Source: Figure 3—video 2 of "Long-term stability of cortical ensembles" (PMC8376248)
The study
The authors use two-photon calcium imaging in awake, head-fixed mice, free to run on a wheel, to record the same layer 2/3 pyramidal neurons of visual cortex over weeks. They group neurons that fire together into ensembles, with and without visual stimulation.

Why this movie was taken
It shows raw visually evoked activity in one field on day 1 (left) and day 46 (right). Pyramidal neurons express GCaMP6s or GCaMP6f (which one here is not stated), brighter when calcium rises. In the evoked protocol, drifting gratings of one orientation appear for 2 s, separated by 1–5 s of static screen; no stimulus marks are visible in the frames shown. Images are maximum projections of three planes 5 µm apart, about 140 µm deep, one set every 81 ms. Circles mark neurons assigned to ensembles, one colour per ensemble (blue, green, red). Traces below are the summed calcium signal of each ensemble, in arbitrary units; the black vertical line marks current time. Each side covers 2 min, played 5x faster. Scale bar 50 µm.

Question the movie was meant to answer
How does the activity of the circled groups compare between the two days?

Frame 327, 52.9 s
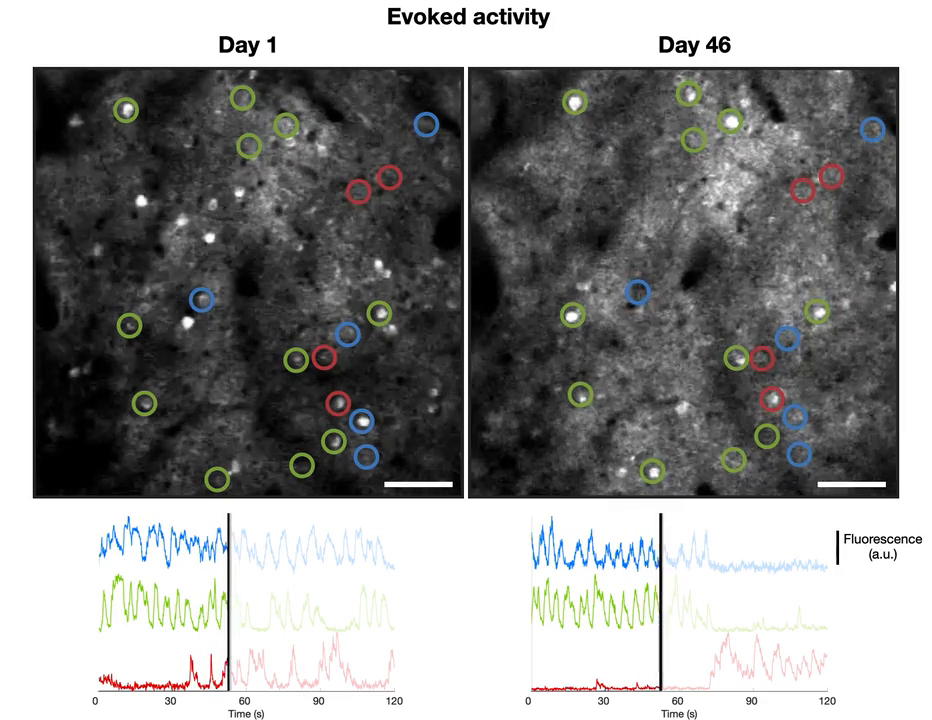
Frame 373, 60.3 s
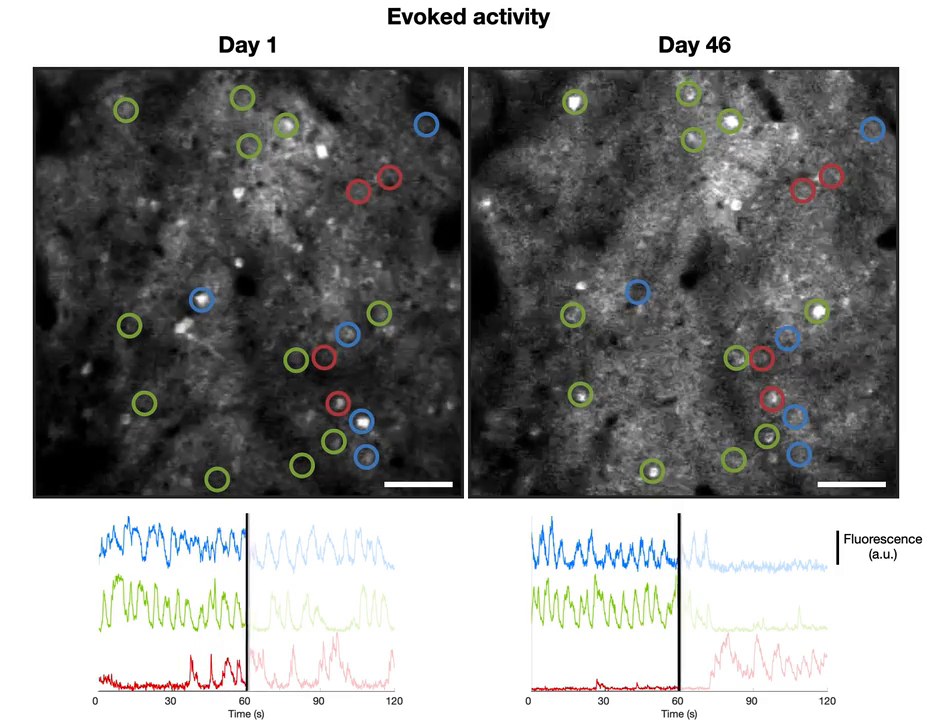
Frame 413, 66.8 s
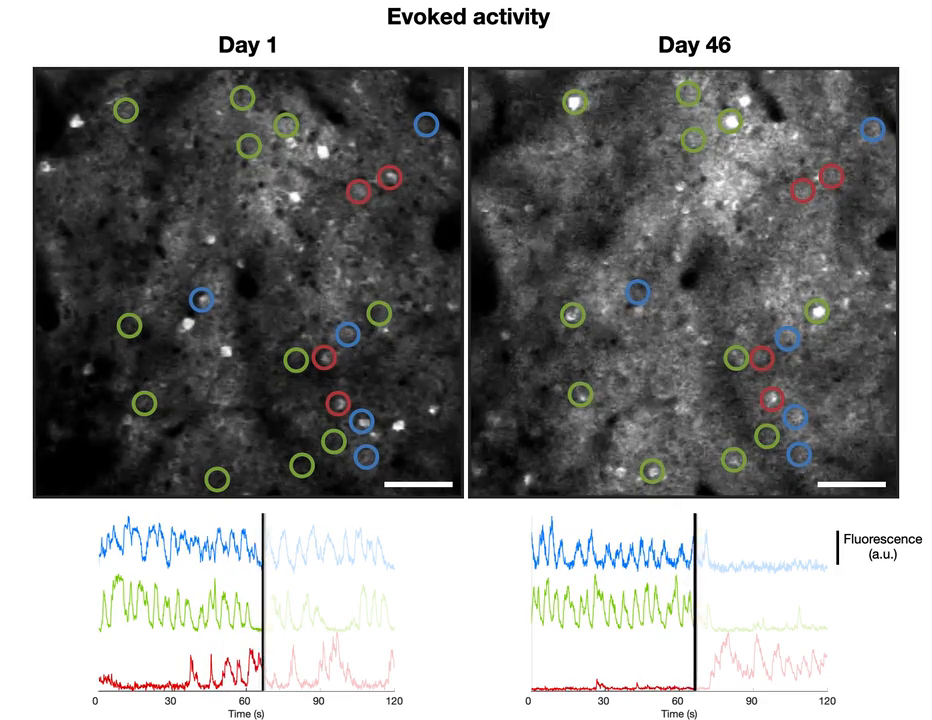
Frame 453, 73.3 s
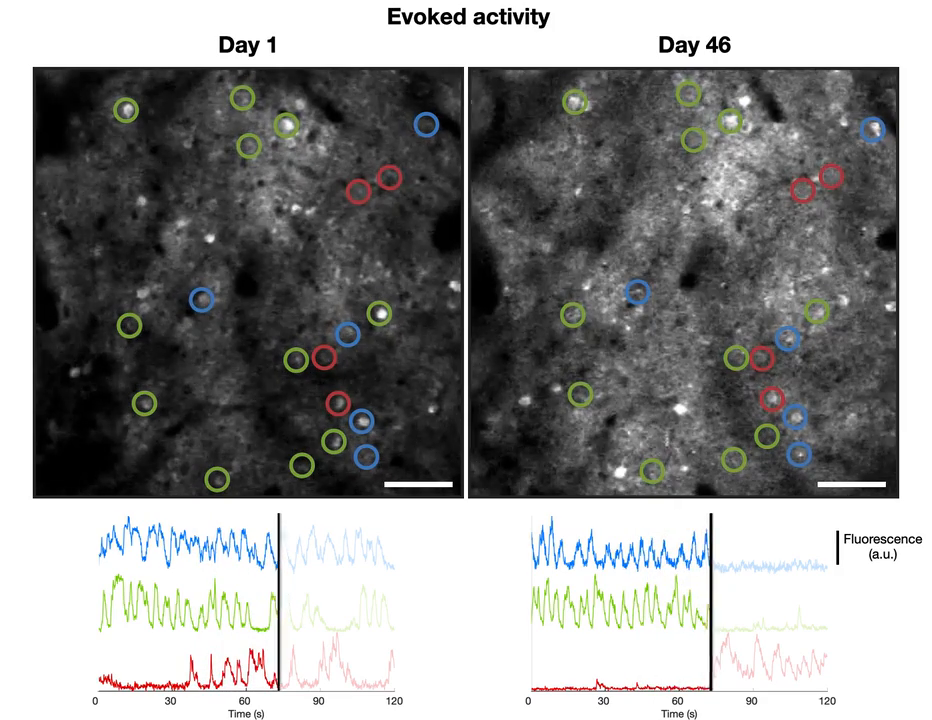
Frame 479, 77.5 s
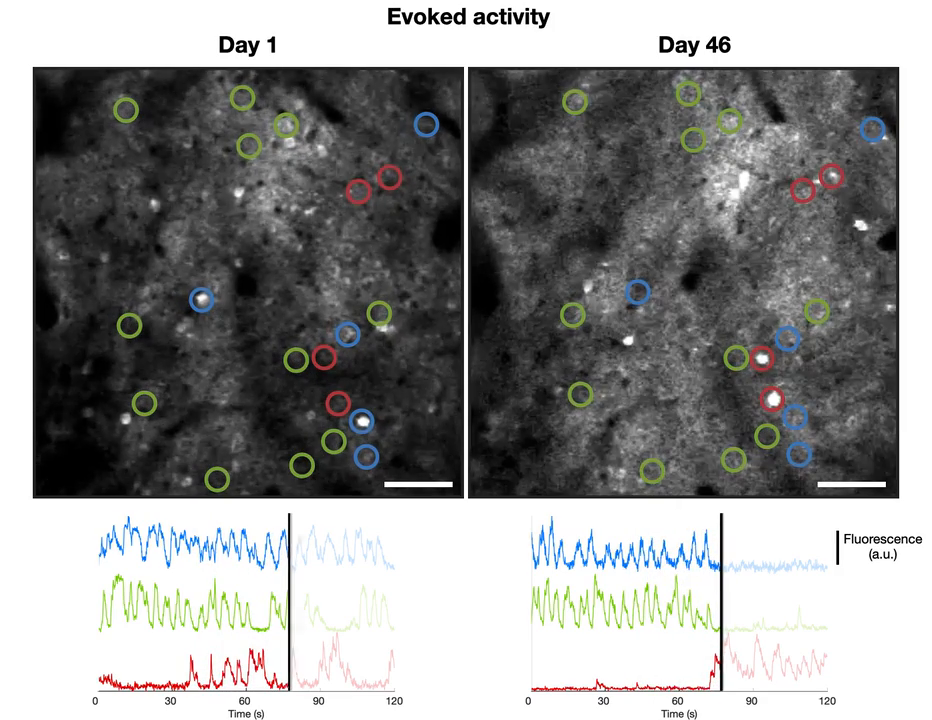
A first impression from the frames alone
The day 46 switch is preceded by a ramp: middle bouts shrink while top-group bouts grow. The notes treat the switch near 75 s as happening within seconds. The summed traces suggest earlier warning. The middle group has one of its largest peaks near 58-60 s, then its next peaks become progressively smaller until it falls silent. Over the same cycles the top group's peaks grow, with its tallest late peaks just before it also goes silent. This is inference: a gradual loss of gain or growing competition, as in adaptation of one population or a slow state change, could push the network to a tipping point. A single stimulus change would not predict a ramp over several cycles. It is one event, and the sums depend on few cells.

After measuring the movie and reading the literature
Group between gratings fades before mouse stops running
In one recording, one group of visual-cortex neurons fired about a third less in its last one or two bouts before the mouse stopped running; the apparent network "switch" is the end of the run, and whether the fading recurs before other stops is untested.

The reader saw the middle (green) group shrink and the top (blue) group grow before the bottom (red) group takes over on day 46, and proposed a network drifting to a tipping point.

What could not be tested comes first. The cause of the shrinkage needs many running stops aligned to wheel speed and pupil, which are not supplied. The one recurrence test available was mixed: a decline before one of two presumed stops in the spontaneous movie, and weak last-burst shrinkage twice on day 1, in 8 and 7 of 11 cells.

The green fall is real in this event. Its last four bouts measure 55, 39, 23 and 27 plot pixels. In raw images the 11 circled cells average 1.23, 0.93, 0.68 and 0.68 of their usual size; 11 of 11 are low across the final two bouts, and 10 of 11 in the second-last, the only low bout wholly before the stop. Neuropil, sharpness and position are steady until then. But 13 uncircled gap-tuned spots are normal in that bout, so I claim nothing beyond the circled cells.

The blue growth is not established. All 5 circled cells have non-negative late slopes, but the trend is within chance, larger peaks occur early, and 31 uncircled grating-driven spots do not grow.

The switch is explained by the paper itself. Figure 1-figure supplement 5 shows a day 46 session with grating marks and wheel speed. Its marks match the movie's blue trace at r = 0.83, against 0.52 elsewhere: the same session. Blue fires in gratings, green in gaps. Running stops at about 72 s and red rises at 72.5 s, while gratings continue.

Part of the ramp is chance timing. The tall 59 s bout fills the longest gap, and bout area tracks gap length (rho 0.61). But earlier gaps equally short gave peaks of 37-47, so 23 and 27 are small. The printed wheel trace suggests faltering: lower surges and a pause near 67 s, with running-correlated neuron 29 shrinking too (by eye). Similar earlier pauses lack small bouts. Mice slow towards the end of runs (PMC11281783) and V1 gain is higher when running (PMC11575896), so fading running gain is likeliest, at about 55%; arousal and chance remain open.

What is left as new is narrow: in one event, circled gap-active cells weakened seconds before the stop while grating-driven spots did not. Aligning all sessions to running stops would settle it.

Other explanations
1. Arousal falling before the stop, rather than speed itself, about 15%. Same prediction; no pupil record; cannot be separated here.
2. Chance in one event, about 15%. The window was picked after seeing the data; only one low bout lies wholly before the stop. Against: 10 of 11 cells share it.
3. Gap length alone, about 10%. Explains the 59 s bout and part of the apparent ramp, and bout area tracks gap length. Against: equal short gaps earlier gave full peaks.
4. Tipping point or growing competition (first reader), about 5%. For: green falls before red rises, and 5 of 5 blue cells have non-negative late slopes. Against: 31 uncircled grating-driven spots do not grow, red shows no pre-switch rise, and the switch coincides with the wheel stopping.
5. Adaptation of green cells. Against: the mean stays at 0.87-1.23 for twelve bouts, then drops.
6. Focus, drift, bleaching or neuropil. Against: steady before the switch. A 0.4-0.5 px shift appears only after it.

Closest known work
Nearest: PMC8376248 (source; passages and figures opened): the running stop and the running-correlated, gap-tuned and grating-tuned cells of this very session are plotted. Left as new: only the drop across the 11 circled green cells just before the stop, in one event.
PMC11281783 (passages opened): mouse velocity falls systematically towards the end of a locomotion bout, while cholinergic axons in visual cortex give a binary running signal. Same: slowing before the stop. Differs: axons, not layer 2/3 cells between gratings; a strictly binary signal would not by itself give a fall before the stop.
PMC11575896 (passages opened): shared gain in mouse V1 is higher when running. Same: gain tied to running. Differs: no alignment to run ends in what I read.
PMC11888233 (opened, one Methods passage; abstract opening): running and rest modules in layer 2/3; no end-of-run result seen.
PMC5289925 (abstract only): running modulation of most V1 cells is stable over 14 days.

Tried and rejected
Zero-lag comparison of image ROIs with the plots gave r = 0.2-0.4 for blue and green until the 1.6-2.1 s image lag was found; the first six decoded images are frozen. Gap length as the full explanation of green peaks: rejected by matched short gaps, although area tracks gap length. Blue growth as a population effect: not supported by 31 uncircled spots, although 5 of 5 circled cells have non-negative slopes. Extension of the green fall to uncircled gap-tuned cells: not supported in the second-last bout (1.02 of usual), and the last (0.57) is cut by the stop. Printed day 46 marks against day 1: no unique fit, as there should be none. Wheel speed could only be read by eye. Searches 26, 27, 31-33 and 38 found no paper on a pre-stop fall in gap-tuned cells; they cover titles and abstracts only.

